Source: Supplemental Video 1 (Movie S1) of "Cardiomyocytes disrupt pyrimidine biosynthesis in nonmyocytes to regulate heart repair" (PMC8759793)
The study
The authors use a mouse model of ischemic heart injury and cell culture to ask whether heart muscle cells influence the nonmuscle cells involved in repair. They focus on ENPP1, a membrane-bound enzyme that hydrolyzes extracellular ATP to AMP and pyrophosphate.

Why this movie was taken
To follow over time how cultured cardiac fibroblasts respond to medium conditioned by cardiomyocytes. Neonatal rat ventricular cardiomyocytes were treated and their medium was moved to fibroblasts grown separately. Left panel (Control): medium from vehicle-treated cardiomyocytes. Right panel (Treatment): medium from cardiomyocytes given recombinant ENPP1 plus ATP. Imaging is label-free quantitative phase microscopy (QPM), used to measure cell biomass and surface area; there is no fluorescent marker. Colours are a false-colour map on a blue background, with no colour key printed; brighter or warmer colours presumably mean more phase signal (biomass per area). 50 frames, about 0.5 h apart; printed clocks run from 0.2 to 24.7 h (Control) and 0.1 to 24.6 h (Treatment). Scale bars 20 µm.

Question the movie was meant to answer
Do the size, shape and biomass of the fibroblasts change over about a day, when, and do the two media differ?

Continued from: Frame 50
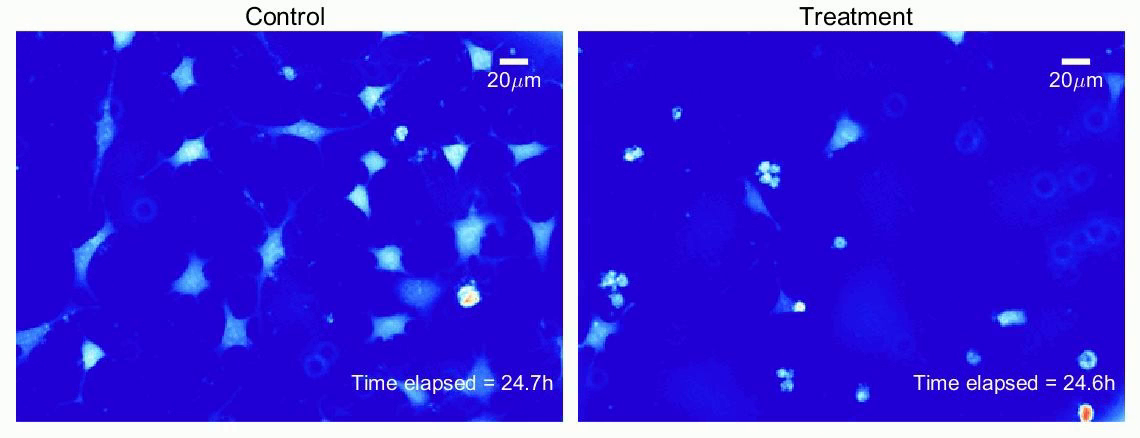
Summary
Cardiac fibroblasts build and repair matrix only while they stay adherent and can sustain synthesis and division. Here they receive cardiomyocyte-conditioned medium. ENPP1 makes AMP from ATP, and cardiomyocytes may process AMP-derived products into something that alters fibroblasts, although leftover ENPP1 or nucleotides could act directly: in vascular smooth muscle, ENPP1 plus ATP slows proliferation through CD73-made adenosine [PMC11240470].

At the start, both cultures hold spread, polarised cells. In ENPP1/ATP-conditioned medium, fibroblasts retract from about 0.6 h and haul neighbours together, so many later "cells" are clusters. Some re-extend by 4-8 h. From about 5 h, single cells or members of clusters condense, and from about 6.6 h they abruptly lose mass, one after another, most consistent with apoptosis ending in membrane rupture. Most of this loss is over by 17 h. A few survivors, including one merged pair that later separates, re-spread and crawl until 24.6 h, without confirmed division.

Control fibroblasts stay motile and divide at about 9.7, 12.7, 18.7 and 23.2 h. A few probably die, including two clump-bearing cells near 20 h.

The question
The movie answers partly. Shape and spread area clearly change, and the media differ: the share of the field covered by cells and larger remnants falls from about 7% to 3% in treated and stays near 8-9% in control. Treated cells have shrunk by 6.1 h, condensed or fragmented by 11.1 h, and left mostly remnants by 16.1 and 24.6 h. Control cells remain spread, with rounding at division and occasional brief contraction.

Biomass can be judged only relatively, because the colour scale had to be inferred. Summed phase is nearly constant while a control cell rounds, divides and re-spreads, and while treated cells condense; it then drops by about 40-75% within half an hour in dying cells, so that loss is real. The treated field's summed phase halves between about 5 and 15 h. The control field's rises to about 16 h and ends modestly above its start, but clumps, background and cells crossing the edge prevent reading this as growth. One field per condition cannot establish effect size, mediator or death pathway.

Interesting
1. Treated fibroblasts retract hours before dying, and some recover. Within clusters of touching cells, death comes in steps, so each cell seems to reach failure on its own schedule. Early retraction may be rapid receptor signalling or medium stress, with death following from slower metabolic injury such as nucleotide imbalance. The timing is clear; two mechanisms are a guess. Test purinergic blockers, uridine or nucleoside rescue, ENPP1/ATP medium never exposed to cardiomyocytes, and caspase and membrane-integrity dyes. A cell-cycle reporter could show whether cycle stage separates survivors from dying cells. The surviving central pair also thins, losing roughly 40% of its summed phase from 16 to 22 h, so survival may not mean full recovery.

2. The largest control fibroblast rounds at 9.2 h, forms unequal lobes, and yields two spreading bodies and probably a third, which spreads, rounds again and loses mass by 20.2 h. It may be polyploid, dividing abnormally and producing one inviable daughter. Confidence is low to moderate; film labelled DNA, tubulin and membrane.

3. Loose clumps in control fall from about 70 to fewer than 20 by 24.7 h as cells gather and carry them, whereas treated remnants persist among few survivors. Fibroblasts may clear debris, but drift or detachment is possible. Confidence is low; offer pH-sensitive labelled debris with and without uptake inhibitors.

